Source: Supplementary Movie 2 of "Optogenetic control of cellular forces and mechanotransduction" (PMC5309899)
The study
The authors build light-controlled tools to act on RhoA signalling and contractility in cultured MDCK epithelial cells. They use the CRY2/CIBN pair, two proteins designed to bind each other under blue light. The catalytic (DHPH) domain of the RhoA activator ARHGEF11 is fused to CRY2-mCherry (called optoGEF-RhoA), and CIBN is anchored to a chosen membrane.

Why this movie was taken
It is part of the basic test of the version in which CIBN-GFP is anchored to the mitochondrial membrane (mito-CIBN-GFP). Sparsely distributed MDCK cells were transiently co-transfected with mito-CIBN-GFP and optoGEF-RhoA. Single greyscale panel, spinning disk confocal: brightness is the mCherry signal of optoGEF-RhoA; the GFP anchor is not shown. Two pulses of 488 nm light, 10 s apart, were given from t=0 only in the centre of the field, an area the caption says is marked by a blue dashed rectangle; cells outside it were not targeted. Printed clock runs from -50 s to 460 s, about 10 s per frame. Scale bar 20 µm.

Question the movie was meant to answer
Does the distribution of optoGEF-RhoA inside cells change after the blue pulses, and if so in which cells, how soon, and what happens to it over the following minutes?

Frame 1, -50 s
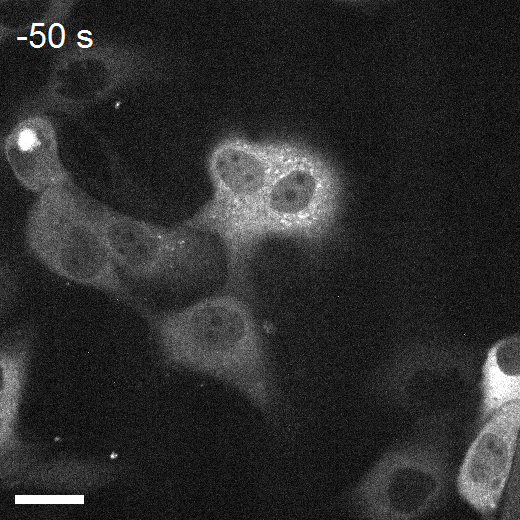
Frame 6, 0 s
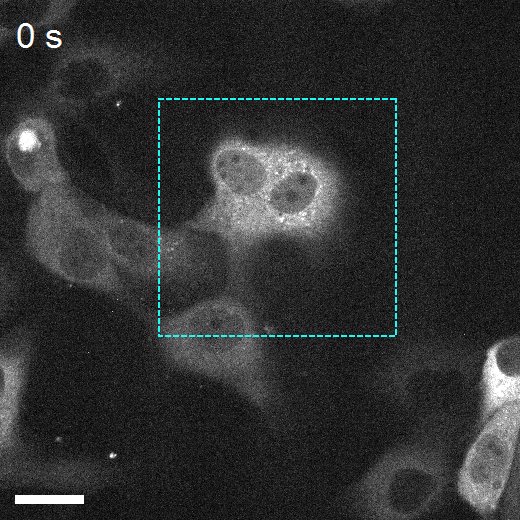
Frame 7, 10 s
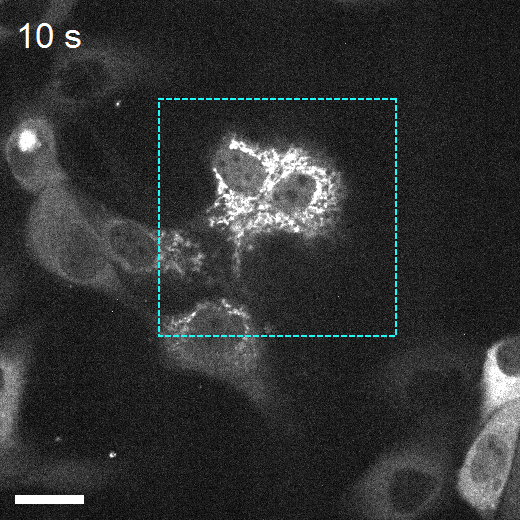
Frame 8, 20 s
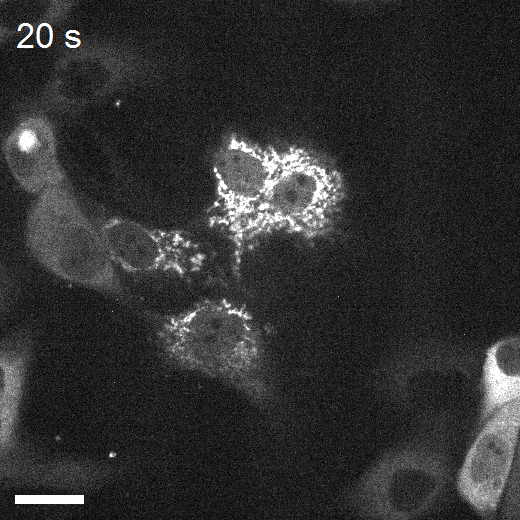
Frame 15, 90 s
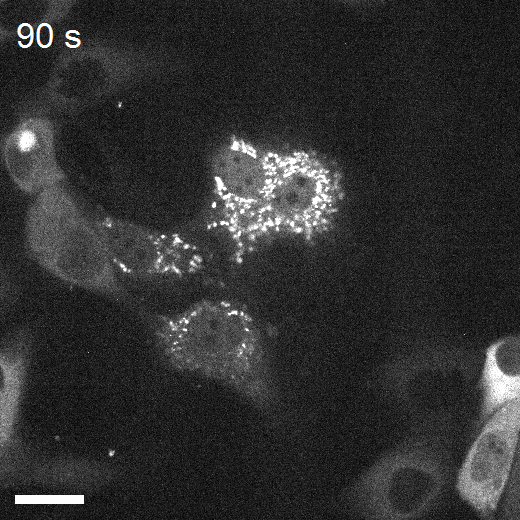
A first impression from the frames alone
Captured GEF turns from a branching network into separate beads before most of it is released. Seen: at 10-20 s the bound optoGEF-RhoA outlines a continuous branching network. By 50-90 s it is mostly discrete, brighter beads, while total bound signal is still near its peak as far as clipping allows. Simple unbinding would dim the network evenly. Known: CRY2 also self-associates in blue light. Inference: CRY2 may cluster on, or bridge, mitochondrial outer membranes; alternatively the mitochondria fragment, perhaps because a RhoA activator now sits on their surface, or the 488 nm pulses stress them. The tool could therefore change the organelle it is anchored to.

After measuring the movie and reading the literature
Label on mitochondria beads up in one cell patch
In one of three lit cell areas measured, a light-captured protein that first outlined a mitochondrial network broke into separate beads within about 30-40 seconds on the printed clock, which fading alone did not reproduce; whether the mitochondria changed shape, and why, is untested.

Two tests that the interpretation needs cannot be run on these files: an independent mitochondrial marker, and the same pulses in cells without the GEF domain. What follows is therefore a confirmed change of label pattern in 1 of 3 lit areas, with its cause open.

Blue light pulls the RhoA activator onto mitochondria. In the central two-nucleus patch the captured signal first traces a branched network (clock 10-30 s) and from about 40 s becomes separate beads. With a fixed foreground area, objects rise from 34 to about 50 and skeleton length per object falls from 19 to 11-12 px between frames 7 and 13-17. A simulated uniform release, using the real pre-light image as free pool, leaves the number flat and raises branching. Frames with similar numbers of clipped pixels still differ: clipped patches shrink from 48 to about 30 px. In the best single case a peripheral thread turns into three beads by frame 12, gaps darkening while peaks stay bright. Nuclear contrast is steady.

Other measurements are less kind. Part of the rise comes between frames 7 and 8, before beads are obvious, and the trend reverses in part at frame 15 and after frame 19. Chain and lower cells show no clear trend, though the chain cell looks beaded by eye.

I favour real mitochondrial remodelling (about 55%) over CRY2 patches on fixed tubes (25%) or focus, motion and clipping (17%), because threads kink and beads move. Pearling cannot be separated from fission.

Movie 4 is the one usable comparison. Its lit cell receives a pulse every 10 s for 190 s and keeps long tubes by eye, which speaks against a general, dose-dependent effect. Its measures do drift mildly towards smaller pieces, but it is heavily clipped and dimming. Clear beading there: 0 of 1.

The paper prints the change in Fig. 1d,e without comment; passages found in text, supplement legends and review file discuss recruitment only. The figure's '5 min' beads resemble movie frames 21-24, so the time scale may be off about two-fold.

In the literature, excitation light alone causes reversible pearl-necklace mitochondria in about 20 s in dye-loaded fibroblasts, a similar CIBN/CRY2clust pair causes aggregation instead, and pearling is a recognised behaviour. What is left as new is only the setting. The deciding experiment is a far-red matrix marker at low gain, comparing optoGEF, CRY2-mCherry alone and anchor-only cells under the same pulses.

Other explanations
1. CRY2 oligomers gather into patches on unchanged tubes (about 25%). For: CRY2 self-association and CIB1 binding occur together (PMC5601944, abstract only); bead peaks hold while gaps darken. Against: threads kink; Movie 4 tubes look evenly outlined, though clipping could hide patches. 2. Small focus shift, mitochondrial motion or clipping (about 17%). For: single plane, 8-bit clipped movie, small trend. Against: equal-saturation comparison, steady nuclear contrast, one thread converting in plane. 3. Uniform unbinding with noise (about 3%): the null goes the wrong way. Triggers, if shape truly changes, none tested: light stress (pearl necklaces in about 20 s on spinning disk, reversible) but there only with red dyes and in fibroblasts; GEF-driven fission (PMC9194559, abstract only); CRY2 bridging, which in PMC11743975 aggregates mitochondria rather than separating them.

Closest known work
Nearest opened: PMC11853634 (passages), excitation-induced reversible pearl-necklace mitochondria, about 20 s on spinning disk; same look and time scale, but red dyes, fibroblasts, restricted fission. PMC11743975 (passages): same anchor logic (Tom20-CIBN-GFP with mCherry-CRY2clust, 488 nm), but reports aggregation, no GEF. PMC13627768 (passages): review of rapid reversible pearling, distinct from fission, Ca2+-induced within seconds. Abstract only: PMC9314359 (light-induced mitochondria-lysosome contacts cause fission), PMC9194559, PMC5601944. Left as new: only the setting, one MDCK cell patch after CRY2-RhoGEF capture on a CIBN anchor; my few searches found no such report.

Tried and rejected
Uniform fading and clipping rejected as sole causes in the central patch. Shape measures gave no trend in chain and lower cells. Unlit cells cannot be a control: without capture their mitochondria are invisible. Dating the Fig. 1d GFP image from nuclear positions failed: hand error is as large as the drift, and the movie tracks in a check jump when recruitment changes the image, so recovery to tubes is not claimed. Not possible here: matrix marker, CRY2 without GEF, anchor-only cells, unclipped data.

